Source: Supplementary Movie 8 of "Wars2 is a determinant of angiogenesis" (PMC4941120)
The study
The authors study Wars2, the gene for the mitochondrial tryptophanyl-tRNA synthetase, in rats, cultured human endothelial cells and zebrafish. In zebrafish they lower wars2 with a translation-blocking morpholino injected at the one-cell stage, then look at vessels and heart.

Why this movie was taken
It shows the heart of an embryo given 1 ng of wars2 morpholino; Supplementary Movie 7 is the matching control. The colours fit the double transgenic line used for the heart work, Tg(myl7:GFP;flk:dsRed): green is GFP in heart muscle cells (myocardium), red is dsRed in endothelial cells, including the endocardium lining the heart. The red reporter also marks endothelium outside the heart. Single panel, no labels, clock or scale bar in the frames shown. The caption does not give age, microscope, frame interval or scale; the related still figure is from 5 days post fertilization. It is not stated whether the frames are a time series of the living heart or steps through depth; the near-identical first and last frames suggest a time series.

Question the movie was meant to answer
How are the green and red layers of the heart arranged relative to each other in this embryo, and does this change across the frames?

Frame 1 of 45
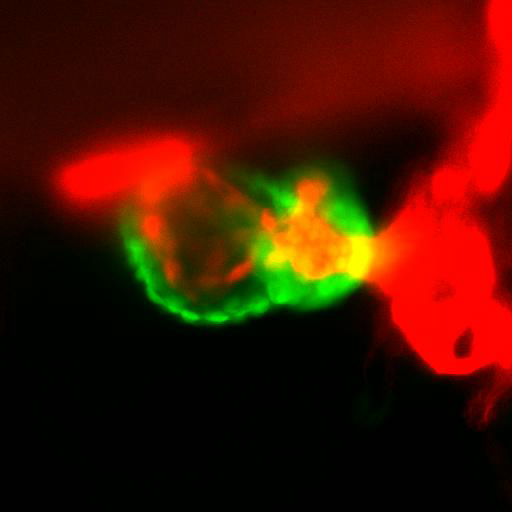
The system is an embryonic zebrafish heart: two muscular chambers in series, each with an endocardial lining inside a contractile myocardial wall. Blood normally enters the atrium, crosses the atrioventricular canal to the ventricle and leaves through the outflow tract. The two layers begin separated by extracellular matrix, the cardiac jelly; in normal hearts this thins as the ventricle matures, bringing endocardium close to muscle. Wars2 charges mitochondrial tRNA with tryptophan, so knockdown should impair synthesis of respiratory-chain subunits; this embryo tests how that affects the heart's layers.

Here the rounder chamber is probably the ventricle, since it joins a strongly dsRed-positive vessel resembling the outflow tract, while the chamber beside the bright venous or yolk-side tissue is probably the atrium. The ventricular myocardium forms a thin, roughly single-cell GFP band, clear only along its outer curve. Its endocardium appears as separated dsRed patches set inward, leaving a dark gap that could be retained jelly, fluid or a poorly attached lining. In the atrium, GFP muscle surrounds a compact, lobed dsRed mass, consistent with crowded, folded endocardium in a contracted chamber, although labelled or autofluorescent contents and out-of-focus overlap are possible. One frame cannot establish beating.

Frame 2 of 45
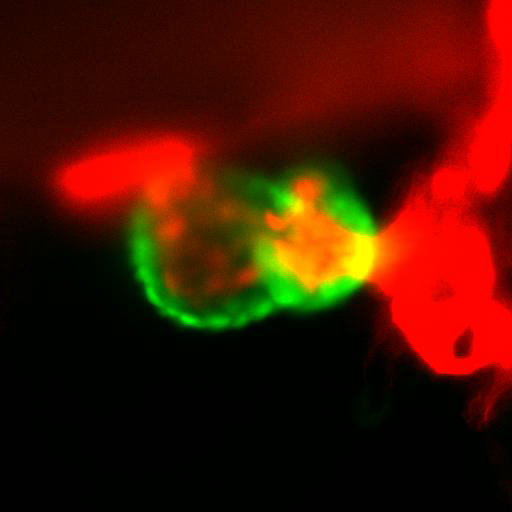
The heart wall is moving, probably in the first part of a ventricular contraction. The ventricular myocardium at the outflow end shifts inward, while its outer curve bulges slightly outward, so the chamber changes shape rather than shrinking evenly. The endocardium beside the inward-moving wall travels further than the muscle, which narrows the presumed lumen and leaves the dark gap at least as wide. The lining is therefore displaced with the beat but not pressed against the muscle, as expected if compliant jelly or fluid lies between them. Some dsRed patches also blur, so cells may be leaving the optical plane.

The outflow vessel and venous-side tissue stay still and unchanged, favouring heart motion over embryo drift or a focus step. In the atrium, the dsRed mass loses its lobed edge and reaches slightly closer to the lower wall, perhaps early relaxation or filling. Whether this is a regular beat needs a return movement.

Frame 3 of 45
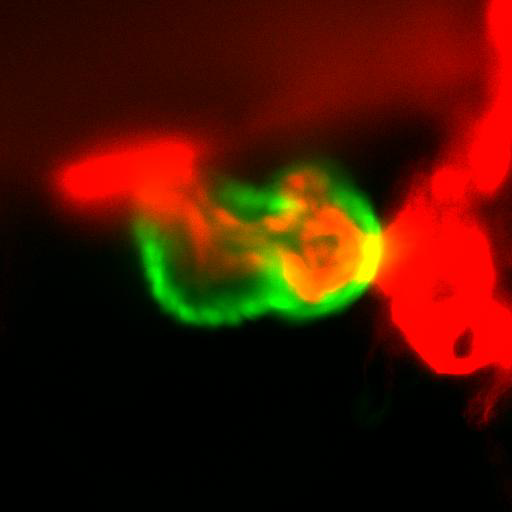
The ventricle is now contracting more strongly while the atrium opens, the alternation expected of a beating two-chambered heart. The ventricular muscle draws inward along its outer curve, and its GFP band looks thicker as the cells shorten. The endocardium collapses much further, from scattered patches around a broad space to dsRed strands running between the outflow end and the atrioventricular canal. The dark gap therefore widens markedly. Incompressible jelly or fluid would explain this: as the wall's circumference shrinks, the material thickens and squeezes the lumen, so modest shortening can nearly close it. Jelly does this in early tubular hearts (PMC6463132), so a gap this wide suggests immature or poorly attached layers, though cells moving out of plane could exaggerate it.

In the atrium, the dsRed mass opens around a darker centre and spreads against a thinner muscle wall, so its folded lining is unfolding, much closer to muscle than in the ventricle. A dark passage through the canal also opens between a hooked endocardial fold and the opposite lip, just as the ventricle squeezes. Blood may therefore enter the atrium from the veins, leak back from the ventricle, or both; backflow is normal before zebrafish valves form (PMC2773122), but no blood cells are resolved here.

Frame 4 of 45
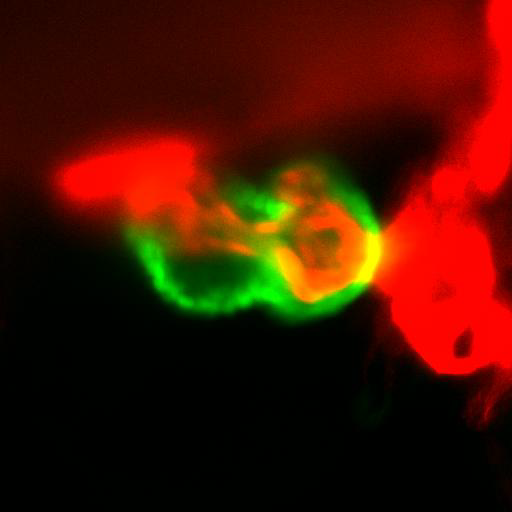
The ventricle is still emptying and probably nears end-systole. Its outer myocardium moves further inward, developing a bumpier contour and a deeper notch at the atrioventricular junction, as expected when shortening muscle cells crowd together. The endocardium retreats further still, into a narrow funnel between the canal and outflow tract, so the gap along the outer curve deepens even as the muscle closes in. Its smooth inner edge suggests a continuous lining around retained jelly or fluid, rather than scattered loose cells, although dsRed alone cannot identify what fills the space.

At the outflow end, the dsRed-positive base broadens toward the ventricle while the vessel beyond stays fixed. Ejected blood may be distending it, or contraction may be pulling it into view. Near the canal, two sharper endocardial strips lie on either side of a narrow passage, possibly the inlet walls drawn together. The atrium keeps filling: its lining opens into a clearer ring around a larger lumen, still lying against its muscle, so the wide separation remains mainly ventricular.

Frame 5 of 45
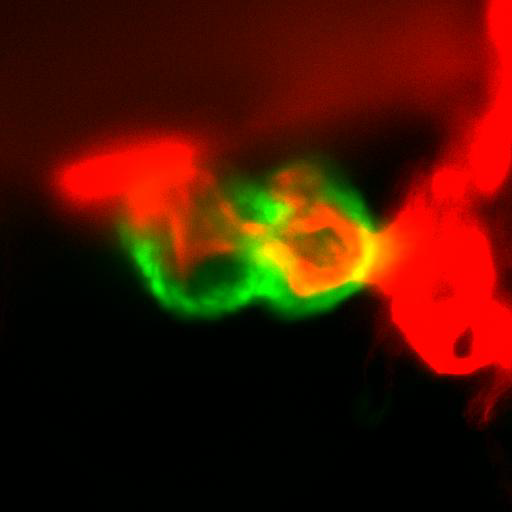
The ventricle seems to be passing from contraction into early relaxation, and its layers are not moving together. The muscle at the outflow end eases slightly outward and the outer curve barely moves, while the atrioventricular junction is still drawn toward the ventricle, so relaxation is probably uneven around the chamber. The endocardium changes far more: a tapered dsRed strand now runs from the outflow base almost to the outer myocardium, and the broad dark gap shrinks to a rounded pocket on the canal side. The lining may be re-expanding as pressure falls, with jelly or fluid shifting into the remaining pocket. The strand could also be a fold or a local attachment to muscle, or endocardium moving into the optical plane. Either way, the separation is not fixed, and the layers can come close at one site while remaining apart beside it.

The atrium has passed its fullest point: its lumen is about a fifth smaller, its endocardium thickens toward the canal and its outer wall draws in slightly. This is probably the start of atrial contraction, though blood drawn out by the relaxing ventricle could also begin to empty it. The lining stays against the muscle.

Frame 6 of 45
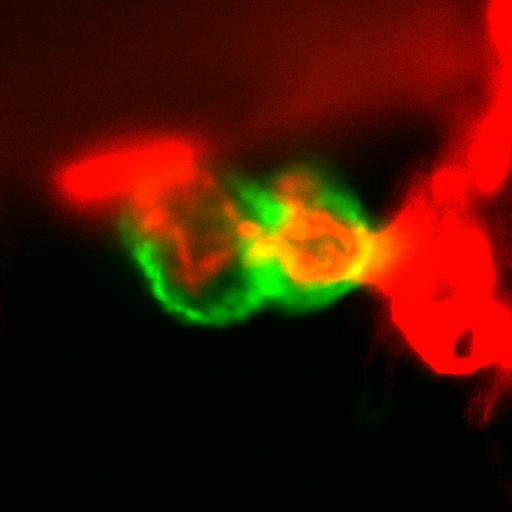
The atrium, which had begun to close, now empties strongly while the ventricle relaxes and fills, the return movement needed to support a real heartbeat. The atrial lumen narrows to a crooked slit, its endocardium crowds into a compact mass, and the muscle beneath looks thicker, which favours active contraction. Blood is probably being pushed through the canal, perhaps helped by suction from the re-expanding ventricle, though no blood cells are resolved.

In the ventricle, the outer myocardium moves outward and stretches into a thinner, smoother band. The strand seen last time now forms one side of a V-shaped endocardial pouch around a widening presumed lumen, which favours a re-expanding lining over an isolated fold. The pocket on the canal side shrinks as the second side moves outward, consistent with jelly or fluid being displaced. Even so, a dark gap remains along much of the outer curve, and the pouch tip stays short of the muscle, so filling has not yet brought the two layers together.

The broadened outflow base also narrows, consistent with the end of ejection.

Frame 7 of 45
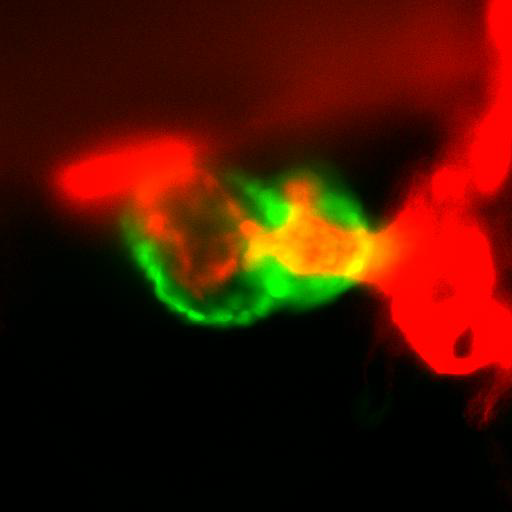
The atrium completes, or nearly completes, its contraction while the ventricle keeps filling. The atrial slit closes, and the endocardium becomes a solid mass tapering into the canal, with a lobe pushed up between muscle segments, probably a squeezed fold of lining. Overlap of GFP and dsRed here shows crowding, or layers superimposed in depth, not cells expressing both.

In the ventricle, the endocardial V opens into a broader, rounder pouch as its canal-side wall swings outward. The outer myocardium barely moves, so the lumen is gaining space mostly at the expense of the gap, probably by displacing jelly or fluid along the wall or out of the plane. A dark crescent nevertheless persists, widest near the canal, so atrial filling does not press the lining flat against the muscle here.

The outer myocardium now resolves into a beaded, single-cell-thick band, as expected of stretched cardiomyocytes, with no clear trabeculae in this plane.

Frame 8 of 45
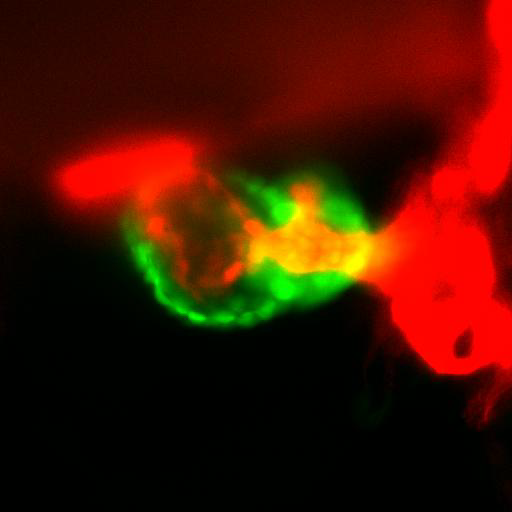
The heart is near the end of the atrial beat and ventricular filling, and the large movements have slowed. The atrium squeezes a little more: its dsRed-positive lining becomes flatter, with thickened muscle beneath it. The atrioventricular junction, both its endocardium and flanking muscle, shifts toward the atrium, probably because the atrium is shortening lengthwise while the ventricle fills.

The ventricular endocardial pouch widens mainly on this canal side, where its wall follows the junction. The tip of the pouch and the beaded outer myocardium stay almost in place. Near maximal filling, then, the crescent between lining and muscle still persists, which argues against the gap being only a product of contraction and fits retained jelly or fluid.

A thin endocardial strand now runs clearly from the outflow base to the canal, with a narrow dark space between it and the nearby muscle. The separation therefore probably extends to the inner curve, although blurred GFP there makes its width uncertain.

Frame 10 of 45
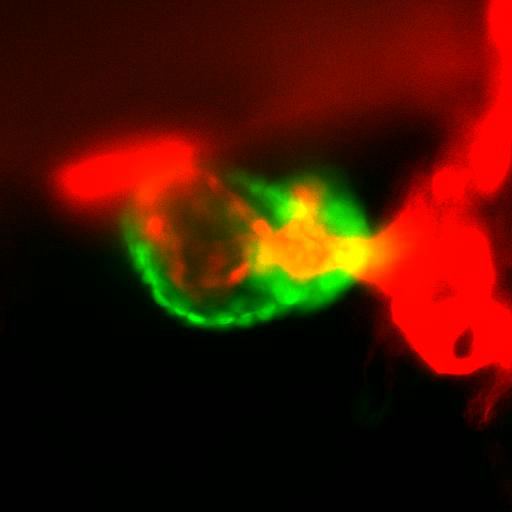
The heart has slowed into late ventricular filling, with the atrium still compact and no new ventricular contraction. The atrioventricular junction keeps creeping toward the atrium, carrying the canal-side endocardium with it, so the ventricular pouch widens slightly on that side. The outer myocardium hardly moves and stays a thin, beaded band, as expected of relaxed, stretched cardiomyocytes.

The atrial lining is shortened between canal and venous end. It bulges toward the lower wall in its middle and narrows toward the venous inlet. This could be the lining folding as the chamber shortens, with the inlet end still squeezed, or the first local relaxation. No open lumen has returned, so atrial refilling is not yet evident.

The dark crescent beneath the pouch persists through this slow phase. Low wall motion makes motion blur an unlikely cause, strengthening the case for a real space between lining and muscle at near-maximal filling, though its contents remain unidentified.

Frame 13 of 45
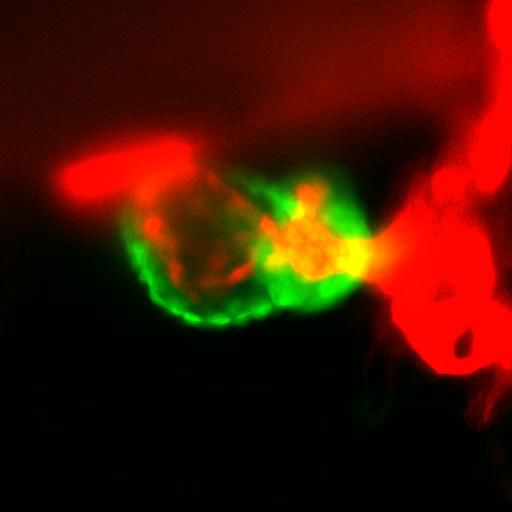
The heart remains in a slow phase between beats, with the ventricle nearly full and the atrium closed but starting to change shape. The atrioventricular junction keeps drifting toward the atrium, and its endocardium follows, exposing a small GFP-positive muscle patch beside the canal and straightening the dsRed strand from the outflow base. The ventricular muscle at the outflow side also creeps outward, roughly half as far as the junction moves, while the wall beneath the pouch is almost still. The chamber is therefore lengthening at both ends, which fits slow residual inflow better than a simple pull by the shortened atrium.

The atrial lining becomes shorter and plumper, with a cobbled texture, and the lobe between muscle segments rounds up. Early refilling from the venous side could swell it, but no dark lumen has opened, so further folding as the chamber shortens is equally plausible. The cobbles may be crowded endocardial cells or trapped blood cells.

The dark crescent beneath the pouch persists, widest near the canal. On the outflow side the lining lies closer to muscle, so separation at near-maximal filling is uneven around the chamber.

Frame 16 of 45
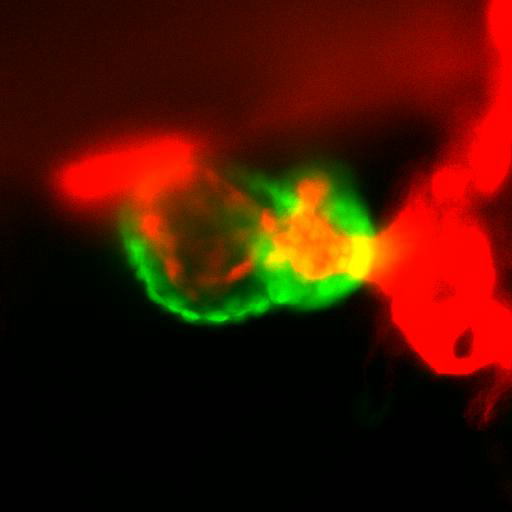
The heart is still in its slow phase: the ventricle remains full and the atrium compact, but the atrium's venous end is beginning to broaden. There the atrial endocardium loses its narrow taper and spreads toward the inlet, compressing the zone where it overlaps muscle into a short band, while the flanking muscle shifts slightly outward. This fits early relaxation at the venous pole, where the zebrafish beat normally starts and so may also end first. No dark lumen has opened, so refilling remains a guess.

The ventricular lining and outer myocardium shift together by a very small amount toward the outflow side, leaving the dark crescent essentially unchanged. This looks like gentle displacement of the chamber, perhaps by the atrium, rather than contraction, which earlier pulled the lining inward much further than the muscle.

The ventricle has still not answered the atrial contraction. This could reflect slow atrioventricular conduction, but without a frame interval or matched control it cannot be called abnormal.

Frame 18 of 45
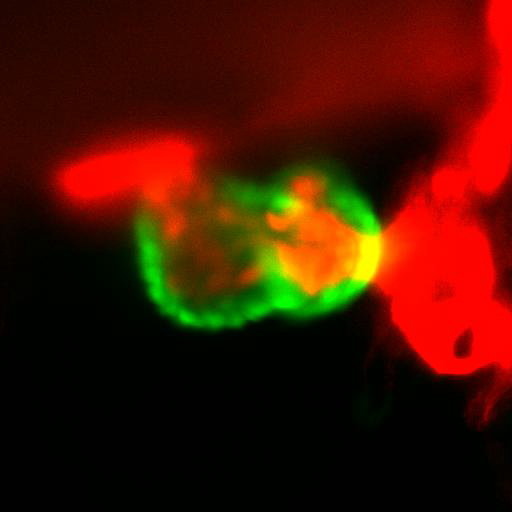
The ventricle starts a new contraction while the atrium opens, so the beat now repeats. The pattern resembles the onset seen at frame 2 but is slightly further on, giving a cycle a little under 16 frames and supporting rhythmic motion in a living heart. After a slight shift, most of the change comes in one frame. The outflow-end myocardium moves inward and its band thickens, as expected of shortening cardiomyocytes, while the outer curve bulges slightly outward, probably because blood and jelly are displaced toward it. The endocardium beside the outflow end again moves inward at least as far as its muscle, so layer separation varies with phase but recurs.

The atrial lining smooths and spreads against a thinning wall, and a narrow dark cleft opens from the canal into the mass, beneath a hooked endocardial fold that could be a cushion or early valve tissue. This is probably the lumen reappearing. Because it opens first at the ventricular end, exactly as the ventricle squeezes, backflow through the canal could be helping to fill the atrium, although venous filling is equally possible without visible blood.

The ventricle does follow the atrium, but only after a long interval. In the control, the ventricle likewise contracts only after the atrium has emptied, so this order alone is not abnormal.

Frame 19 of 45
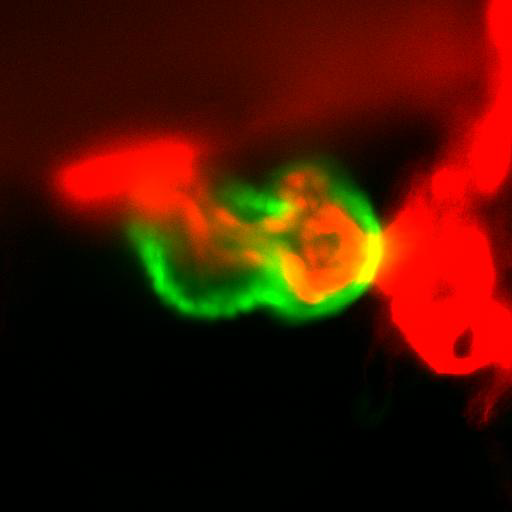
The ventricle is now in forceful systole while the atrium fills, repeating the stage seen at frame 3 about 16 frames later. The ventricular myocardium draws inward along its outer curve and notches more deeply at the atrioventricular junction. Its endocardium again collapses further than the muscle, from faint patches around a broad space to strands between outflow base and canal. The wide gap thus reopens within one frame, whereas filling took many. This recurrence favours a compliant layer of jelly or fluid squeezed with each beat over a chance focus shift.

On the inner curve, the muscle sharpens into a band with a small dark pocket between it and a dsRed strip, strengthening the earlier suggestion that separation extends there. The outflow base broadens and the nearest muscle edge tips outward, perhaps from ejected blood.

The atrial lining opens into a ring, still against its muscle. dsRed material inside could be an unfolding endocardial fold or labelled contents. The upper lobe also hollows, suggesting that it is a recess of the lumen.

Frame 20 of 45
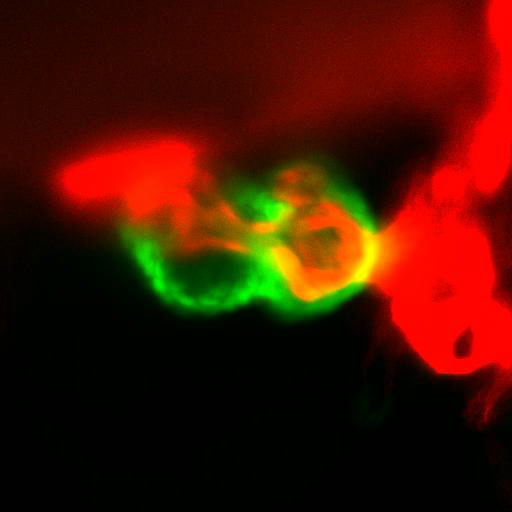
The ventricle reaches or nears end-systole while the atrium keeps filling, matching the stage seen at frame 4. The ventricular outer myocardium moves only slightly further inward, but its band looks broader and coarser, with bright flecks in places two deep. Shortened, crowded cardiomyocytes would explain this better than trabeculae, since the relaxed wall was a single beaded row.

The endocardium is now drawn up into a smooth, continuous strand from the outflow base to the canal, with a rounded dark pocket between it and the muscle. A lining taut over the pocket fits retained jelly or fluid, and its return at the same phase argues against loose cells or a chance change in focus. The faint GFP haze inside is probably out-of-focus muscle.

The outflow base extends toward the ventricle and the adjacent muscle tips further outward, perhaps from ejected blood. The atrial lumen widens as the dsRed material within it thins, which favours an unfolding lining, still held against its muscle.

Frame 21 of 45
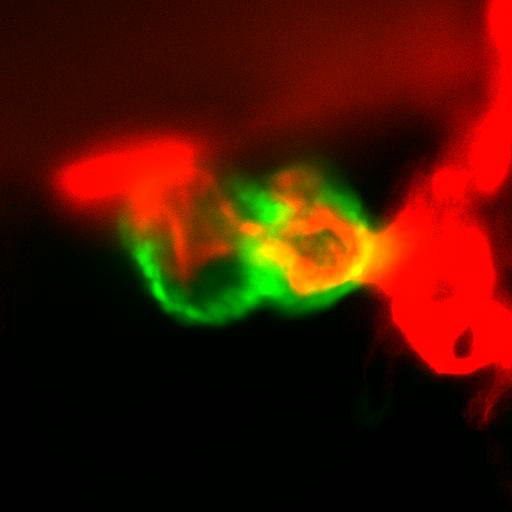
The ventricle turns from contraction to relaxation while the atrium starts to squeeze, so the second beat reverses as the first did. The outer ventricular myocardium moves outward and its outflow side thins back toward a single beaded row, as lengthening cardiomyocytes would, although the canal side stays broad and blurred.

The endocardium moves much further. From the taut strand across the chamber, one side swings down to a point just short of the muscle, while a shorter canal-side strip marks the other side of a reopening pouch. The dark pocket shrinks toward the canal, probably as jelly or fluid is displaced. The strand's return at this phase favours a re-expanding lining over a chance fold or fixed attachment.

The atrial lumen becomes smaller and irregular as its lining thickens inward and shifts toward the canal, suggesting early contraction. This stage falls between those seen at frames 5 and 6, so the beat is probably slightly shorter than 16 frames, or varies a little.

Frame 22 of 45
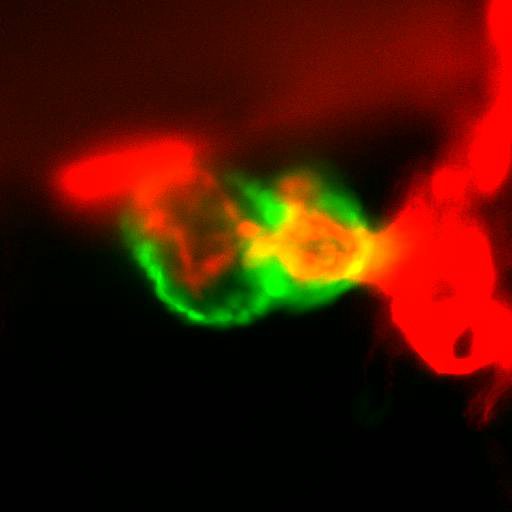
The atrium contracts strongly while the ventricle relaxes and fills, so the emptying-and-filling exchange seen at frames 6 and 7 recurs. The atrial lumen closes almost to a slit as its endocardium crowds inward. The muscle beneath thickens, and the hollow in the upper lobe closes too, supporting its being a recess of the same lumen. Blood is probably entering the ventricle, though no cells are resolved.

The ventricular endocardium re-expands: its canal-side wall swings outward to meet the outflow-side strand, forming a V-shaped pouch around a wider presumed lumen. The canal-side myocardium, still broad a frame ago, thins into the beaded row, so relaxation probably reached this part of the wall last. The dark pocket flattens into a crescent, consistent with jelly or fluid being displaced.

The pouch tip still stops short of the muscle, and a dark space remains beside the inner-curve lining. In both beats, then, early filling narrows the separation without closing it.

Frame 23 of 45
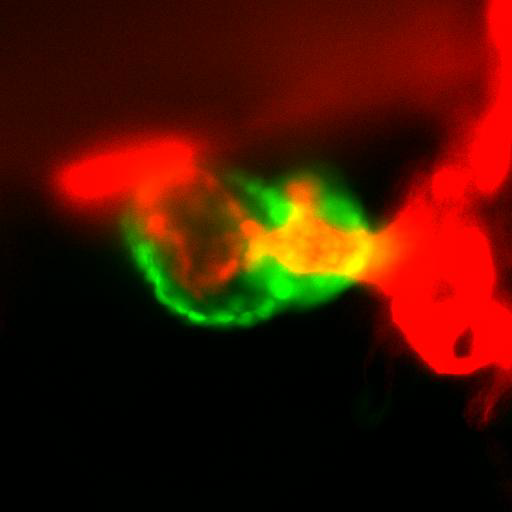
The atrium completes, or nearly completes, its second contraction while the ventricle keeps filling. The last of the atrial slit disappears, the endocardium packs into a solid mass tapering toward the canal, and the muscle beneath thickens. The upper lobe narrows to a solid, stalked knob between muscle segments, as expected if this recess empties with the main lumen. The stage closely matches frame 7, so the beat is still about 16 frames long.

The ventricular endocardium rounds from a V into a U-shaped pouch, mainly because its canal-side wall moves outward, while the beaded myocardium hardly shifts. The lumen therefore again gains space at the expense of the gap, whose jelly or fluid is probably being spread along the wall. A dark crescent remains, widest near the canal, and a clear wedge separates lining from muscle on the inner curve.

A faint GFP patch lies just inside the canal-side wall; it could be out-of-focus muscle or an inward-protruding cardiomyocyte, so an early trabecula cannot be excluded there.

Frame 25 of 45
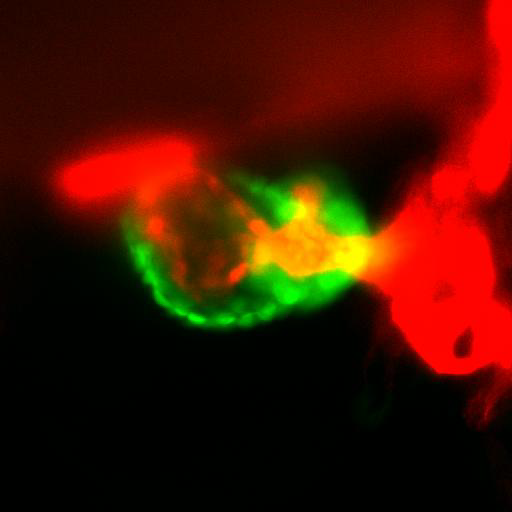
The heart has entered the slow late-filling phase of this second beat, as it did around frames 8 to 10: the atrium stays contracted while the ventricle gains a little more space. The atrioventricular junction creeps toward the atrium, and the canal-side endocardium moves with it, slightly further than the adjacent muscle, so the ventricular pouch broadens and squares off. The outer myocardium scarcely moves, and a dark space again remains beneath the lining, showing that incomplete apposition at near-maximal filling recurs in successive beats.

The atrial endocardium shortens between canal and venous end, bulging toward the lower wall while its inlet end narrows within the surrounding muscle. Continued lengthwise squeezing, with folding of the lining, is the likeliest cause, since no lumen has reopened.

The faint GFP patch in the ventricular gap keeps its position beside the beaded wall, so it is probably real muscle, either blurred wall from another depth or a small inward protrusion, rather than passing signal.

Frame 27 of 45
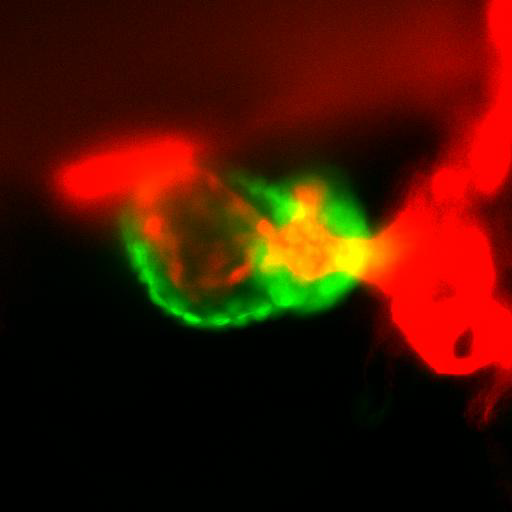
The heart remains in the slow phase between atrial contraction and the next ventricular beat, repeating what happened around frames 10 to 13. The atrioventricular junction continues to creep toward the still-compact atrium. A rounded endocardial knob at the canal, possibly cushion or early valve tissue, moves with it, and the inner-curve lining straightens into a longer strand. The ventricular muscle at the outflow side again creeps outward by a smaller amount, so the chamber lengthens at both ends. Residual inflow would explain this, with the shortened atrium perhaps also pulling on the junction.

The atrial endocardium becomes shorter, deeper and more cobbled, without an open lumen, so it is probably still folding rather than refilling. As it draws back, a small GFP-positive strip of canal muscle is exposed between it and the ventricular lining. This strip's return at the same phase suggests a fixed part of the canal wall.

The ventricular muscle beneath the pouch barely shifts. The dark crescent and the wedge on the inner curve persist, so slow stretching still does not bring lining and muscle together.

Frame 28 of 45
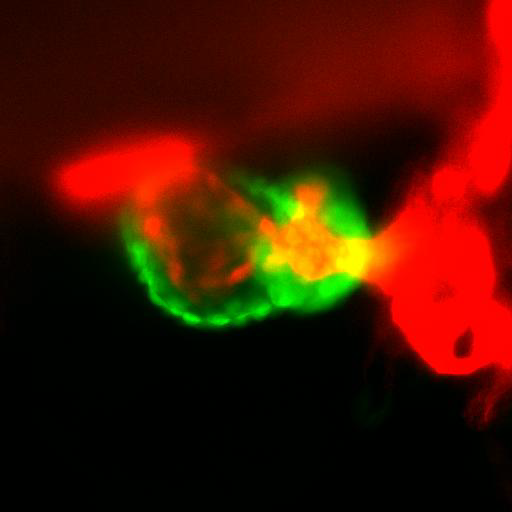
The heart stays in its slow phase between beats, with the ventricle full, the atrium closed and neither chamber starting a new contraction. The atrioventricular junction creeps slightly further toward the atrium. The canal knob and the nearby ventricular lining move with it, so the ventricle is still being stretched gently at this end while its outer beaded muscle stays almost still.

The atrial endocardium also shifts a little toward the venous inlet, and its overlap with the inlet muscle shortens, although the outer atrial wall barely moves. The packed lining can therefore be displaced slightly within its muscle, probably by pull from the junction. The strip of canal muscle remains exposed, and no lumen has opened, so refilling is still not evident.

The dark crescent and inner-curve wedge do not change measurably. With so little motion, they probably mark a stable separation filled with jelly or fluid, rather than a brief lag between the layers.

